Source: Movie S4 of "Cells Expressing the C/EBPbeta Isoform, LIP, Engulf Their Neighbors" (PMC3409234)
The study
The authors use an adenovirus to overexpress LIP, a short isoform of the transcription factor C/EBPbeta, in the human breast cancer cell line MDA-MB-468, and examine how these cells behave in culture and towards neighbouring cells.

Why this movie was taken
It is one of four time-lapse movies following mixed cultures live. GFP-positive, LIP-expressing cells (green) were mixed about 1:3 with uninfected MDA-MB-468 cells labelled with CellTracker orange dye (shown red), then plated on coverglass-bottom dishes. Single panel, two-colour fluorescence; overlap of the two colours can look yellow. Movies S3 and S4 were taken with a 40× objective on an upright microscope in a 37°C chamber. The time-lapse experiments lasted 6 to 14 h, but the frame interval and duration of this movie are not stated. No clock or scale bar is visible in the first and last frames.

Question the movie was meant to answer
How do LIP-expressing cells and dye-labelled uninfected cells behave and interact over several hours, and what becomes of each?

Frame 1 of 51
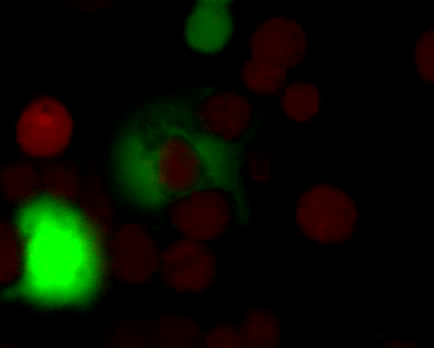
Two populations of the same breast cancer line share this dish. The infected cells carry LIP, a short C/EBPβ isoform that keeps the DNA-binding and dimerisation domains but lacks most of the activating region, so it generally opposes the longer isoforms. GFP marks these cells and fills their cytoplasm. The uninfected neighbours hold CellTracker dye, which becomes trapped inside living cells, so each cell's origin can be followed through contact, uptake or death.

Most dye-labelled cells are round and smooth-edged, singly or in small clusters, probably still loosely attached after plating. The LIP cells differ among themselves: one is intensely GFP-positive and extends a process, one is compact, and a dimmer central one is broadly spread with thin projections. GFP intensity reflects both expression and cell thickness, so it is not a direct measure of LIP.

The central cell already surrounds a dye-labelled cell, whose oval body sits where GFP is reduced, with GFP-positive cytoplasm on both sides; other labelled cells press against its margin. This fits an early or completed engulfment, but a cell lying above or below could look similar in a single projected view. The enclosed cell keeps a distinct outline, with no clear mixing of labels. Whether it stays, escapes or is degraded is the question to follow.

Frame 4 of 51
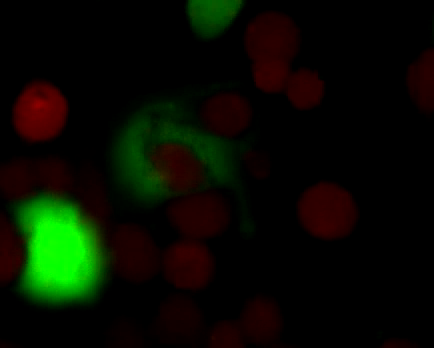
The central LIP cell keeps its dye-labelled neighbour in place while both change shape. The inner cell goes from an upright oval to a broader, tilted one, and the GFP-positive cytoplasm around it shifts to match, curving over its upper side as a thick band. The two move as a mechanically coupled pair, which favours enclosure or tight adhesion over chance overlap. Signal from both labels now overlaps at one edge, so host cytoplasm probably lies above or below part of the inner cell. The GFP border is thin on the side facing the next dye-labelled cell, so complete closure is unproven. The inner cell's dye has not spread into the host, giving no sign of fusion or breakdown.

The host also lengthens one thin process, probably by actin-driven protrusion. The brightest LIP cell instead withdraws its process and stays moulded around a dye-labelled neighbour, without engulfing it. Elsewhere, three uninfected cells draw into closer contact, so clustering does not require LIP overexpression.

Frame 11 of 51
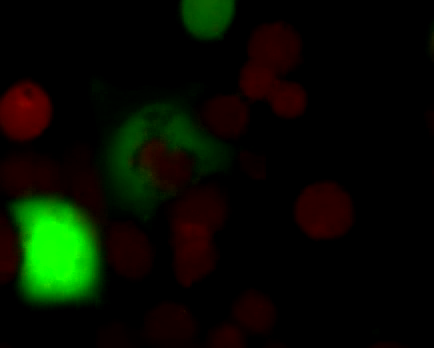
The LIP cell keeps hold of its dye-labelled partner, but the contact between them is changing. The inner cell goes from a smooth oval to an irregular, two-lobed body, and a narrow gap lacking both labels opens between it and the host cytoplasm on the side away from the host's tapered end. This could be fluid in a vacuole around an internalised cell, as seen in entosis, or a cleft beside a cell only partly wrapped. The lobing probably reflects cortical contraction in a living cell, though early damage is possible. GFP remains weak on the side facing the uninfected neighbours, so closure is still unproven.

The host withdraws its long process and later spreads faint projections from the opposite side, so it remodels its adhesions while holding its partner.

Just outside, a round uninfected cell becomes elongated and lobed and presses against its neighbour, so uninfected cells also deform actively, unless this one is becoming unhealthy. The brightest LIP cell still only adheres to its neighbour.

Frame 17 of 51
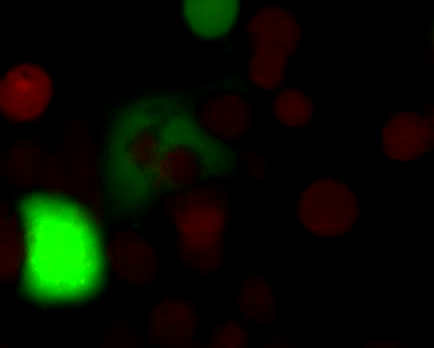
The dye-labelled cargo of the central LIP cell pinches into two bodies without coming fully apart. The lobed body narrows at its middle over several frames, and two rounded masses move apart until about frame 15. Dye between them still reaches roughly 70% of the brightness of the dimmer mass, so a bridge joins them while host GFP presses into the cleft. The smaller mass sits in its own unlabelled space, ringed by GFP on most sides, which strengthens the case for a vacuole. The other lies toward the side where closure is still unproven. The inner cell may be constricting around a large lobe, starting to divide, beginning to fragment, or being pinched by the host; two overlapping cells moving apart could look similar, though the persistent bridge makes that less likely. The earlier lobing was therefore more than a passing contraction. Dye remains confined, so there is still no clear degradation.

The host extends and then withdraws one faint process, and sends another past its attached uninfected neighbour, so it keeps probing while loaded. One uninfected cell leaves the three-cell cluster and another quickly enters the field, probably drifting, showing that some contacts are weak and reversible.

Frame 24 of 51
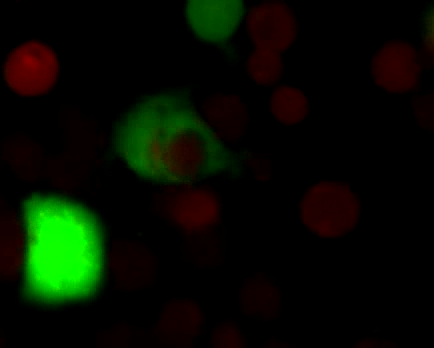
The LIP host abruptly contracts around its cargo. Until frame 23 it stays broadly spread, then by frame 24 its wide margin toward the brightest LIP cell has pulled in. GFP rises as the footprint shrinks, probably because the same cytoplasm is piled thicker rather than newly made. Adhesion release with actomyosin contraction would act this fast; a focus change alone is unlikely, since neighbours keep their size and sharpness. Faint projections persist at the tapered end.

The two dye-labelled bodies draw back together. Their spacing falls by about a third between frames 15 and 23, before the contraction, with dye still bridging them, and they lie against each other by frame 24. Retraction of a lobe fits this better than a finished division or the loss of a free fragment. The smaller body also loses its unlabelled space and becomes a patchy zone of mixed signal; its vacuole may have shrunk, but host cytoplasm sliding over it would look similar. The larger stays round and distinct, and a thin GFP rim returns on the side that had looked open, which strengthens the case for enclosure.

Outside, the elongated uninfected cell rounds up, and the compact LIP cell extends a short process.

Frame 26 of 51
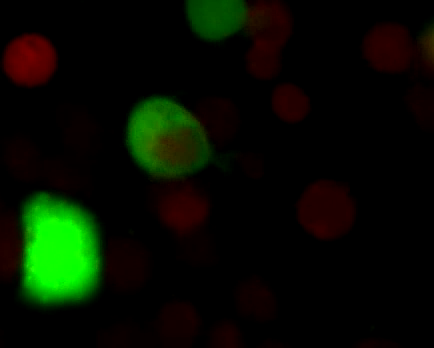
The LIP host carries its contraction through to near-complete rounding. Its spread margins pull in over two frames to leave a smooth egg shape, and only the tapered end stays tethered by a thin strand, probably a retraction fibre still held by adhesions. Loss of adhesion with rising cortical tension explains this best. Mitotic entry or early injury could also round a cell, but there are no chromosomes to see and no blebbing.

The cargo rounds up with it: GFP now borders the larger dye-labelled body on every side, including the once-open one, which further favours full enclosure. Its sharp outline and dark surround give way to a hazy zone of both labels, and the smaller body merges into that zone. Faint dye signal also appears over the thickest host cytoplasm, where it was almost absent while the cell was spread. The cargo may be leaking dye or breaking down, but a taller host would also put blurred cargo signal above and below its own cytoplasm, so dye release is unproven.

The compact LIP cell withdraws its short process, while faint GFP now overlaps the adjacent uninfected cell, suggesting new contact.

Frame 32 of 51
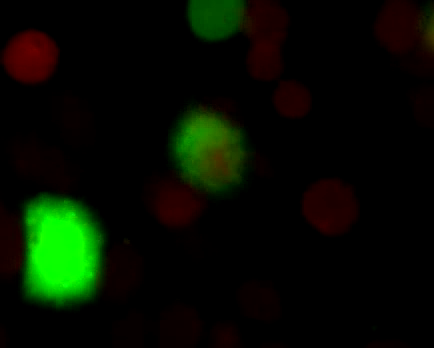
The rounded LIP host loses its last visible anchorage and then breaks loose, taking its cargo with it. The strand at the tapered end fades over several frames while the cell becomes nearly spherical. Only at frame 32 does the host jump about half a cell diameter toward that side. Its neighbours barely move, so this is not stage drift, and its newly blurred outline suggests it has lifted off the dish. A sudden slide with no leading protrusion fits passive displacement after adhesion loss, perhaps helped by recoil, better than crawling.

The dye-labelled zone travels with the host and keeps roughly its place inside, while the uninfected cell against the host's edge keeps its position and is not carried along, although the host still touches it after sliding past. This is strong support for internalisation, though very tight adhesion could do the same. The zone is now smaller and patchier, but rotation and defocus could cause that, so digestion remains unproven. Detachment could reflect stress or early death in the host, or mitotic rounding, but neither blebbing nor division is visible.

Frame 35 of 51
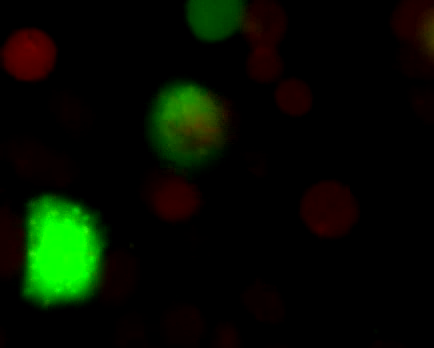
The LIP host is now so weakly anchored that it shifts as a unit with its cargo. It first slides a little further in the same direction, along the flank of the uninfected neighbour it touches, edges back slightly at frame 34, then by frame 35 jumps about half a cell diameter the other way, leaving that neighbour in place. The reversal supports passive rocking of a detached cell over directed crawling. A fine projection and a small bulge appear briefly at frame 34, perhaps a last tether or weak cortical activity.

Before the jump, the dye-labelled zone again looks broad and rounded inside a crescent of host GFP. This weakens the earlier hint of digestion at frame 32, since orientation or focus can change its apparent size. After the jump it looks irregular and streaky, but the host still partly overlaps a dim uninfected cell, which may add dye signal. Retention is well supported; breakdown is not.

The brightest LIP cell stays spread and develops a ragged margin with small projections, probably ruffles or short protrusions.

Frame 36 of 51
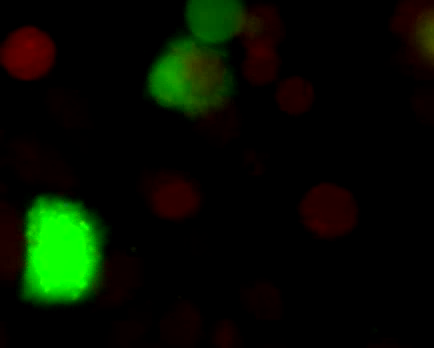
The detached LIP host moves again with its cargo, sliding more than half a cell diameter in one frame until it meets the compact LIP cell. A second step in the same direction makes simple rocking less likely, but passive drift still fits best: the cell shows no leading protrusion and neighbouring cells barely shift. The compact cell stays put, so the contact may be a chance encounter rather than attraction.

The cargo again appears as a broad, rounded dye-labelled zone, set to one side against a thick cap of host GFP, with a fainter GFP rim on its other sides. Its streaky look at frame 35 was therefore probably orientation, focus or overlap, not breakdown. The dim uninfected cell the host had overlapped is now partly uncovered near its trailing edge, while the main dye zone has travelled with the host, further supporting internalisation. The host outline becomes more angular, perhaps from renewed cortical activity or simply from rolling.

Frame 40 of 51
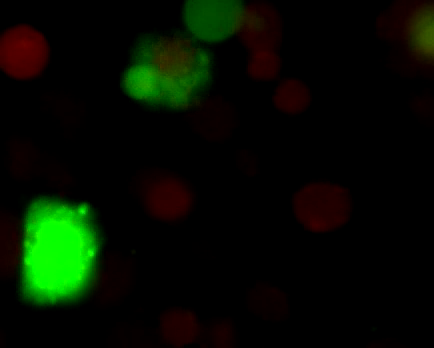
The LIP host pushes out a large, smooth, GFP-filled bulge, most simply a bleb formed where pressurised cytoplasm breaks through or detaches from a weakened actin cortex. It follows several frames in which the cell rolls and drifts with an increasingly irregular outline: a pointed flap appears at frame 38 and small knobs and notches at frame 39, while the thick GFP cap swings around the cargo. By frame 40 much of the cap has become this rounded bulge, and GFP in the rest of the body looks dimmer and granular, with a second, smaller knob on the far side. Blebs can be reversible, but spreading surface activity with lost adhesion and uneven cytoplasm makes injury or early apoptosis more likely than mitotic rounding. The cell still holds GFP, so there is no sign of wholesale membrane rupture.

The dye-labelled zone stays in the main body, bordered by GFP, and only a trace of dye overlies the bulge. The cargo is therefore retained, not expelled, although its hazy outline leaves its condition unknown.

The brightest LIP cell remains spread but carries small rounded knobs along its margin, so some projections I called ruffles may be small blebs.

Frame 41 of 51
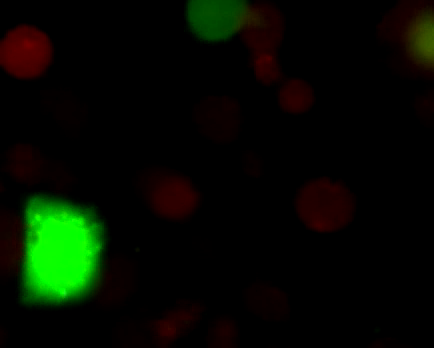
The LIP host vanishes with its cargo between these two frames, most likely because the detached cell floated out of the focal plane or field. GFP and dye disappear together, including the bleb, and no ghost, fragments or free dye-labelled body remain. Lysis could empty GFP this fast, but would probably leave some dye-labelled debris, so rupture followed by drift is possible but unsupported. Neighbours stay in place, including the compact LIP cell it had touched and the dim uninfected cell near its edge, so only the unanchored cell was lost. The cargo was never seen to escape or be digested, and its fate, like the host's, is now open.

One uninfected cell near the lower edge turns abruptly from round to irregular and patchy, suggesting blebbing or fragmentation. One of the cluster beside the compact LIP cell also starts to shrink, with dye brightening at one spot, so such distress is not confined to LIP cells. The brightest LIP cell loses its most prominent knob but stays spread and keeps smaller ones, so its blebs turn over; this alone cannot separate recovery from early death.

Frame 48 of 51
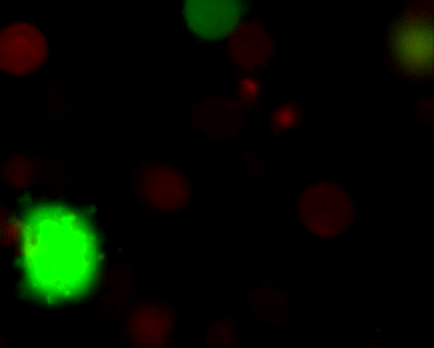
The brightest LIP cell is losing its spread, angular shape and rounding up while its surface blebs. Its corners beside the dye-labelled neighbour draw in, and small GFP-filled knobs multiply around the margin, changing position between frames. Continuous bleb turnover with falling adhesion suggests high cortical tension and probable stress or early apoptosis. The cell retains GFP, so death is unproven.

Its neighbour changes too, from a dim, broad body to a smaller, brighter, irregular one, with mixed signal at the contact by frame 48. This could be early uptake or blebs overlapping a shrinking cell.

Two uninfected cells near the compact LIP cell become irregular, then shrink to small bright bodies, one of them after throwing off a small dye-labelled lobe. This is as expected for apoptotic condensation without visible engulfment. The uninfected cell near the lower edge instead becomes round again, but larger, brighter and hazier than before, its visible footprint growing by about half. This could be re-rounding after a transient disturbance, or swelling of a cell losing control of its volume. The faint GFP overlap beside the compact LIP cell disappears, suggesting transient contact.

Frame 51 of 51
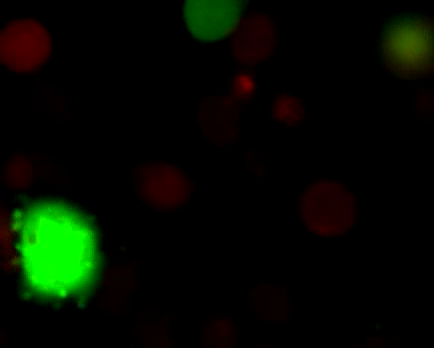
The brightest LIP cell keeps blebbing without crossing into visible lysis. Its GFP-filled knobs appear, move and retract around the whole margin in every frame, while the cell body keeps its size and its GFP, although its clipped brightness would hide a modest loss. Such turnover needs active actomyosin, so the cell is still alive or in early apoptosis. A small dim pit in its cytoplasm persists, possibly a vacuole.

Uptake of its neighbour now looks less likely: by frame 51 an unlabelled gap separates them along much of the contact, with beaded knobs bridging or overlying it. The mixed signal at frame 48 was therefore probably bleb overlap.

The enlarged uninfected cell near the lower edge loses over 90% of its dye signal between frames 48 and 49, leaving a faint, patchy trace. Coming straight after its enlargement, this fits swelling and membrane rupture with dye release, though detachment is possible. One condensed uninfected cell becomes broader, dimmer and lobed, consistent with late apoptotic breakdown.

A blurred round body at the field margin moves clear of the dye-labelled cell it had overlapped, yet still carries both labels over the same area. That favours a loaded LIP cell, or one that has taken up dye, over chance overlap. It was already at the margin while the lost host was in view, so it is a different cell.

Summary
LIP-expressing cells (GFP-positive) and dye-loaded uninfected cells of the same breast cancer line adhered, remodelled and sometimes died together. Times are frame numbers because the interval is not stated; the related Movie S3, also 51 frames, carries a clock of about 6 min per frame.

At frame 1 the central LIP cell, spread and anchored, already surrounded a dye-labelled cell. That cargo became lobed by frame 11 and pinched into two bodies by frames 15–17, the smaller in an unlabelled space resembling a vacuole. The bodies stayed bridged, drew back together and formed one zone by frames 25–26. The host contracted from frame 24 and was nearly rounded by 26, probably through adhesion loss and actomyosin tension. It detached with its cargo at frame 32, drifted, grew irregular, formed a large bulge, probably a bleb, at frame 40, and was gone by 41.

The brightest LIP cell stayed spread but carried small surface knobs from the mid-30s, then rounded and blebbed heavily through frame 51 without visible GFP loss. The compact LIP cell changed little. Some uninfected cells stayed round; from frame 41 others condensed, became irregular or, after enlarging, lost their dye.

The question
The movie answers it partly. One LIP cell very probably holds an uninfected cell inside it: cargo and host deform together (frames 1–17), GFP borders the cargo on all sides in projection (26), and they travel together, leaving a touching neighbour in place (32–40). Entry preceded the movie, so it cannot show who initiated it, or whether the cargo was alive then. Dye spread faintly over the rounded host's cytoplasm, but orientation changed this, so blur explains it as well as release does. Digestion, death and escape of the cargo were not shown; both cells' fates are lost after frame 40. In Movie S3 a LIP cell opens and releases its cargo, so retention is not the only outcome. The brightest and compact LIP cells showed no clear engulfment. Uninfected cells also died, probably, without visible engulfment, as others break up away from LIP cells in Movie S3. With no control infection, LIP's role cannot be judged.

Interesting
1. The cargo pinches into two bodies inside the host (frames 11–17), then comes back together (15–25). A lobe pushed out and retracted fits best; an abortive division, early fragmentation or pinching by host actomyosin remain possible. In other cells a minority of internalised cells do divide inside their hosts [PMC10907354]. Confocal stacks with a DNA marker in uninfected cells, plus LAMP1 and caspase reporters, would separate these.

2. The loaded host rounds, detaches and blebs (frames 24–40). Carrying cargo may stress a cell or weaken its adhesion, but infection, LIP or imaging could do so, and the brightest LIP cell blebs without visible cargo. My confidence in a cargo effect is low. Compare detachment and annexin V staining in loaded and empty LIP cells, with GFP-only virus and unilluminated controls.

3. A blurred body carrying both labels sits at the margin from about frame 6 and comes largely into view by 49–51, clear of the dye-labelled cell it had overlapped. It is not the lost host, since both are visible up to frame 40. It is probably a second loaded, loosely attached LIP cell; my confidence is moderate, because blur hides any inner outline. Confocal sectioning, or flow imaging of floating cells, would test whether loaded cells are enriched among them.

